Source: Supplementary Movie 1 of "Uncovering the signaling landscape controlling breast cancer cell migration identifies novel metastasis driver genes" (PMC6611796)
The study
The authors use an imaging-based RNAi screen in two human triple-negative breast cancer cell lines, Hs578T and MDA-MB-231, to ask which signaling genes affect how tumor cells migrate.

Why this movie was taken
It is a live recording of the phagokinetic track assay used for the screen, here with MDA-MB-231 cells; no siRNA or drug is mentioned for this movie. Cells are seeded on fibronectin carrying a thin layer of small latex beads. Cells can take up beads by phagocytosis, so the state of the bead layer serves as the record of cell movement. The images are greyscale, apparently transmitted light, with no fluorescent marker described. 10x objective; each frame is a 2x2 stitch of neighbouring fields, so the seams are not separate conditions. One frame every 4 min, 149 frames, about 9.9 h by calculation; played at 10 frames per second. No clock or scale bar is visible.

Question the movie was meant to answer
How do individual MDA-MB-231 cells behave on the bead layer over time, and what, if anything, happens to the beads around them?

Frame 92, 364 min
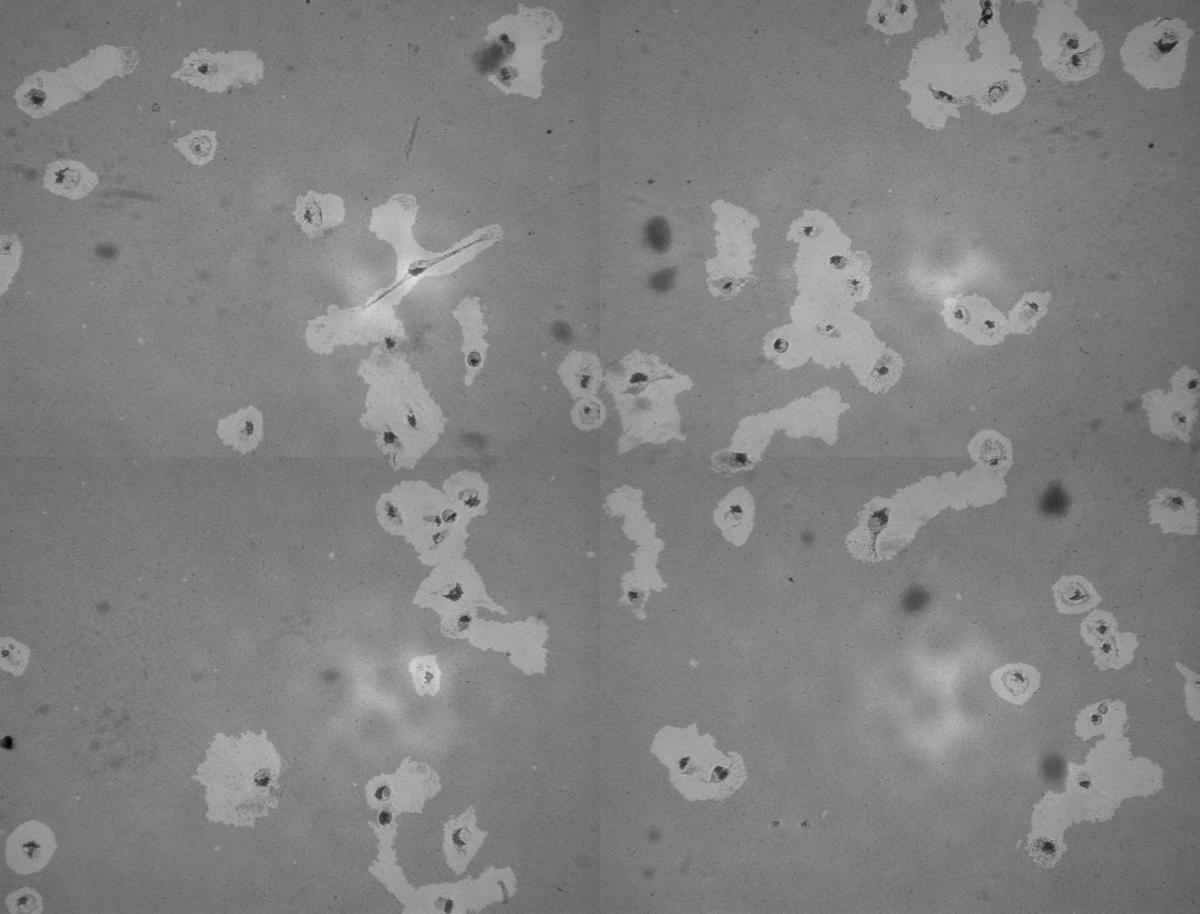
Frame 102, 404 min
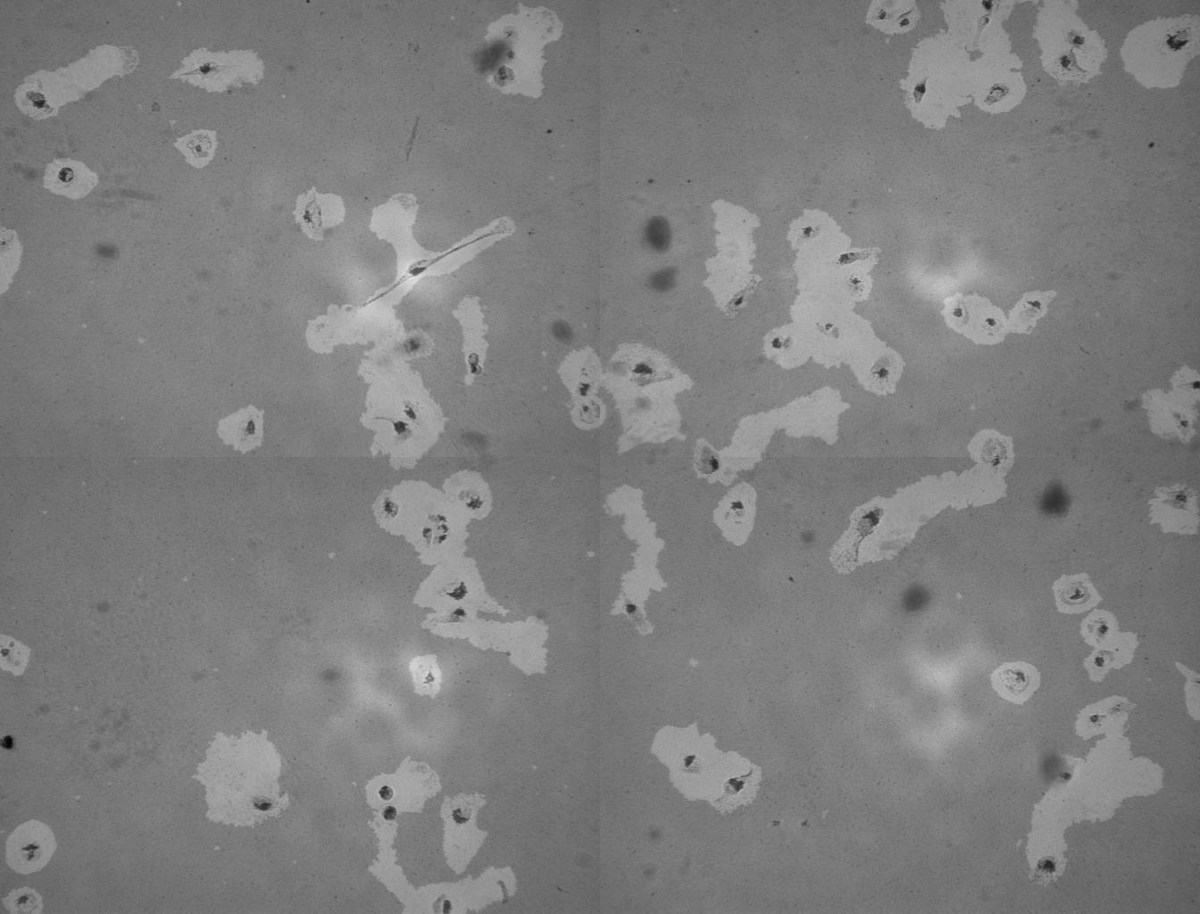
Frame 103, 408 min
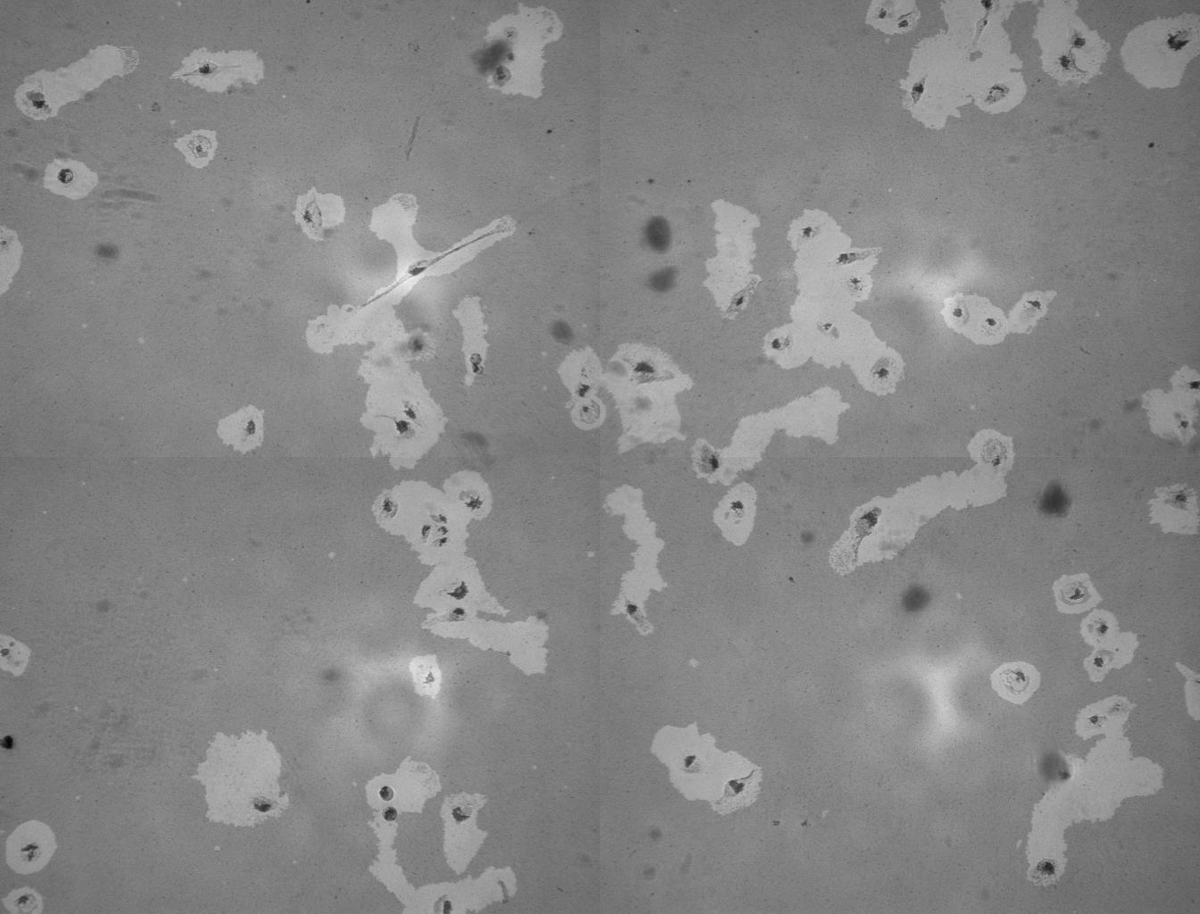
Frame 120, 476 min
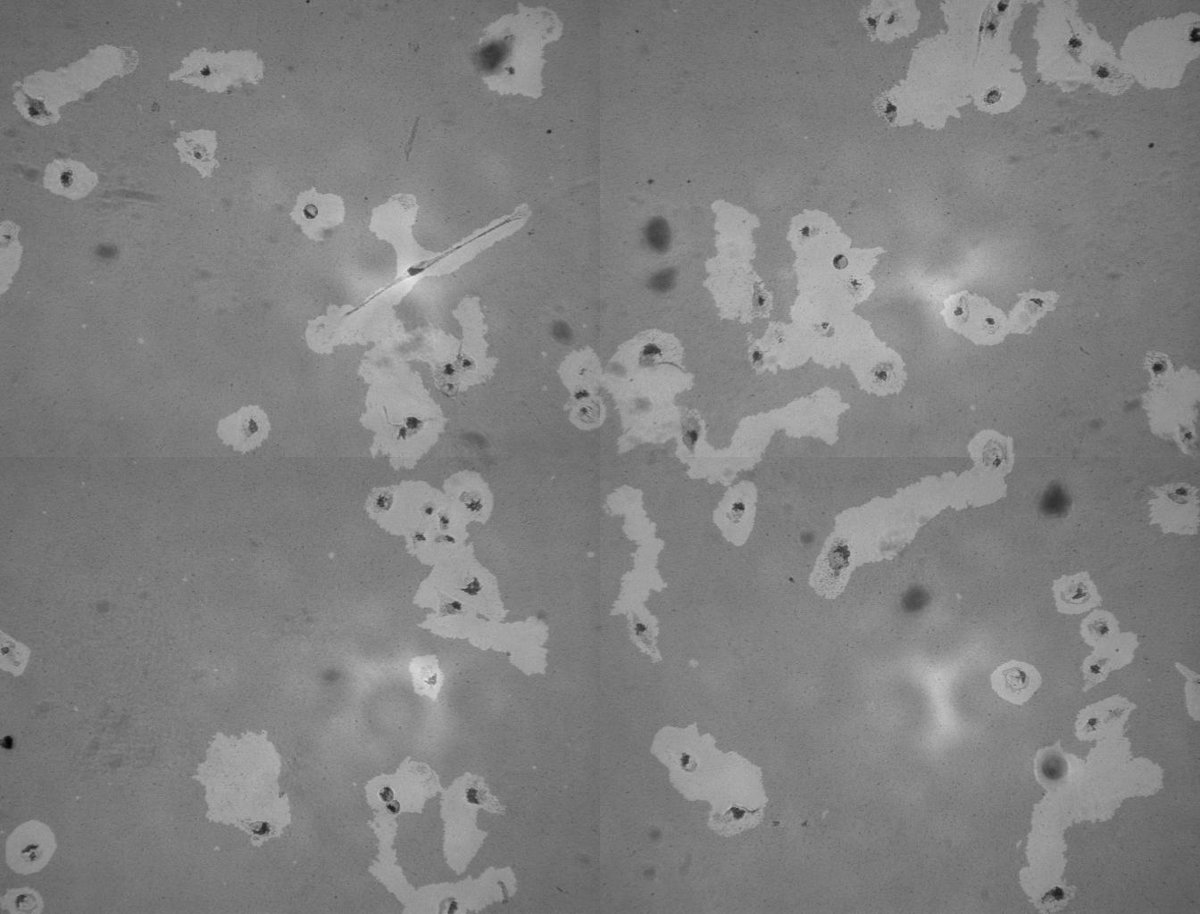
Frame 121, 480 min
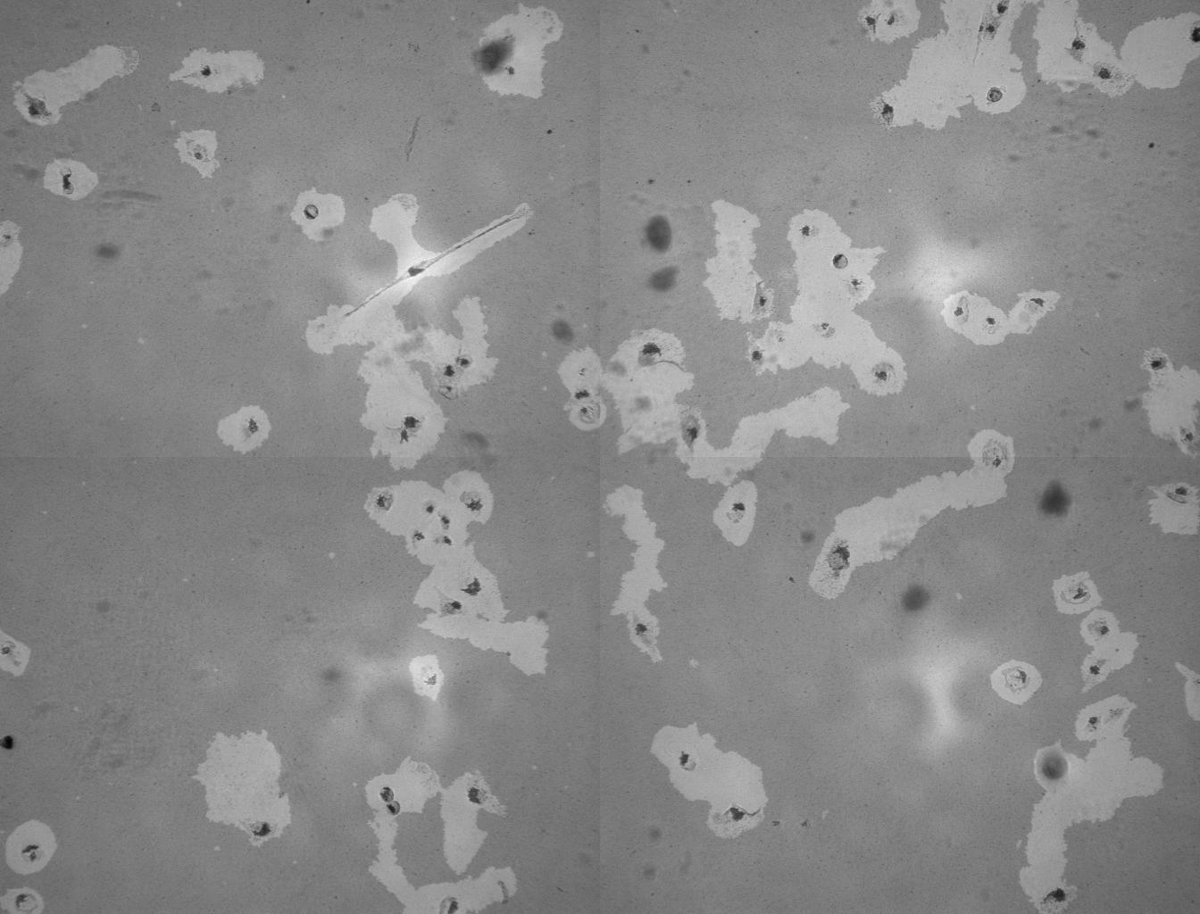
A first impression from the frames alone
Mitotic-like rounding lasts longer as the recording goes on and ends in many undivided spheres. Seen: the first four divisions (about 64-196 min) follow roughly 30-40 min of rounding. Those from 352 min on take about 45-110 min, and several later spheres remain single to the end; the one in the large cluster stays round from about 452 to 592 min. Established: cells round up in mitosis, and checkpoint delay prolongs this state. Inference: accumulating beads could obstruct the spindle or furrow, or light, medium or temperature drift could delay mitosis. Either way the assay would change the cells it measures and bias late track area. Adhesion loss or death could look the same.

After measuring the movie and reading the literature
Cell division slows as the recording goes on
In one movie of breast cancer cells on a bead layer, 4 of 4 cells that rounded up early divided within 40 minutes, but only 1 of 9 cells that rounded up after about 6.4 hours divided within an hour and 5 were still single balls after more than 100 minutes; the cause is untested.

What cannot be tested comes first: this movie has no light-dose series, environmental record, unfilmed wells, viability dye or DNA marker. The cause of what follows is inference.

Cells round up to divide, and the time until they split stands in for the length of mitosis. I sought every rounding in the movie and read each one frame by frame, giving 22 episodes in one field. Four of four cells rounding before 240 min split after 32-40 min. Six of six rounding at 268-328 min split after 44-88 min. Of twelve rounding from 384 min on, three split or seem to, at 52 (unclear), 72 and 116 min. Five are still single after 104-144 min, one is unreadable after 116 min, and three had just rounded. Late cells differ from earlier ones with censoring included (permutation p 0.0006), and dropping doubtful cells keeps the trend. The observation is confirmed for this movie.

The spheres stay sharp and intact. In late divisions that can be read, two lobes appear within one or two frames, as early on, which suggests a delay before anaphase. Motion in the field does not fall.

The bead-obstruction idea is not supported: darkness inside the sphere does not predict duration, and two heavily beaded early cells split in 32-36 min. This is a crude measure, and time in contact with beads is not excluded.

The bead-free mock movie of the same line shows no trend (rho -0.18, 15 divisions; Cox 0.36). It is an imperfect control. It differs in optics, interval, density and dish, my first scoring favoured short tracks, and a wider look found some roundings of about 100 min or more at early and late times. It shows only that an obvious time trend is not seen there. The Hs578T bead movie is not informative.

The likeliest class of cause is stress accumulating during the recording, from light or environment (about 60%). The nearest paper I opened already plots this relation: under strong fluorescence light, cells entering mitosis at 6-12 h take longer than those at 0-6 h. Another measures it by brightfield rounding. What remains new is only the setting.

The source paper does not report it in Figs 1 and 2, the Methods, or the supplement passages I read. The authors remove multi-cell tracks; an undivided sphere would pass that filter. Screen plates were fixed at 7 h, and the five longest spheres began after that, so any effect on the screen is unknown and may be small. Filmed and unfilmed wells, with and without beads, would decide.

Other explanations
1. Bead amount inside the cell obstructs spindle or furrow: about 12%. Against: sphere darkness does not predict duration (rho 0.20, p 0.50, n 13; dark fraction rho -0.11; Cox about 0). Two early cells with dark fractions 0.40 and 0.60 divided in 36 and 32 min. With onset in the model darker cells divided sooner if anything, and this holds with the two darkest late cells removed. For: darkness is a crude proxy that tends to rise with onset (rho 0.38, p 0.08), and the only other movie with divisions is from the bead-free assay.
2. Time in contact with beads, or a chemical from them, whatever the amount: about 13%. Confounded with elapsed time; not testable here.
3. Global cooling as sole cause: about 7%. Against: fast two-lobe step and sustained motion; 4-min sampling is coarse.
4. Death or adhesion loss: about 5%. Against: intact, sharp spheres up to 144 min. Not excluded cell by cell without a dye.
5. Chance or scoring: about 3%. Small n, unblinded, one field; censoring was modelled.

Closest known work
PMC10620154 (opened in passages), nearest: Fig. 2b-c plots mitotic duration against time of entry after imaging start; under high light, cells entering at 6-12 h take longer than those at 0-6 h (150 cells). Same relation and time scale. Differs: RPE1-type fluorescence imaging with NEBD timing, controlled light, no beads. PMC12738901 (opened in passages): rounding-to-division time in brightfield goes from 30 to over 55 min with near-UV dose, with more arrested round cells; warns that temperature and medium can mimic it. PMC8718804 (abstract opening only): PC3 under blue light, mitotic delay not a sensitive measure. PMC4891019 (abstract opening only): chrysotile fibres and cytokinesis regression. What is left as new is only the setting: a transmitted-light recording of a phagokinetic track assay. No paper on mitotic timing in that assay was found.

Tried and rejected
Bead-load test: no prediction of duration; one misplaced crop was corrected. First ring detector too slow, one run lost. Many candidate tracks were interphase cells or debris and removed by eye.
Control weaknesses, stated against my reading: the first-pass Movie 4 scoring used only bright, short (up to 16 detections) tracks, so it could miss long roundings. I then viewed 36 omitted tracks: several more ordinary divisions, but also a few spheres that look round for about 100 min or more, early (track 47), middle (117) and late (185, 187). They are not in the statistics. With the first-pass long ones (108 min undivided at onset 84 and 588 min; 132 min at onset 540 min), prolonged rounding also occurs without beads; what is missing there is an evident trend. The late comparison 1/9 versus 8/10 within 60 min (Fisher p 0.005) is therefore indicative only. Two daughters' separation times (cells 14 and 54) were obscured by neighbours and do not support the fast-separation point.

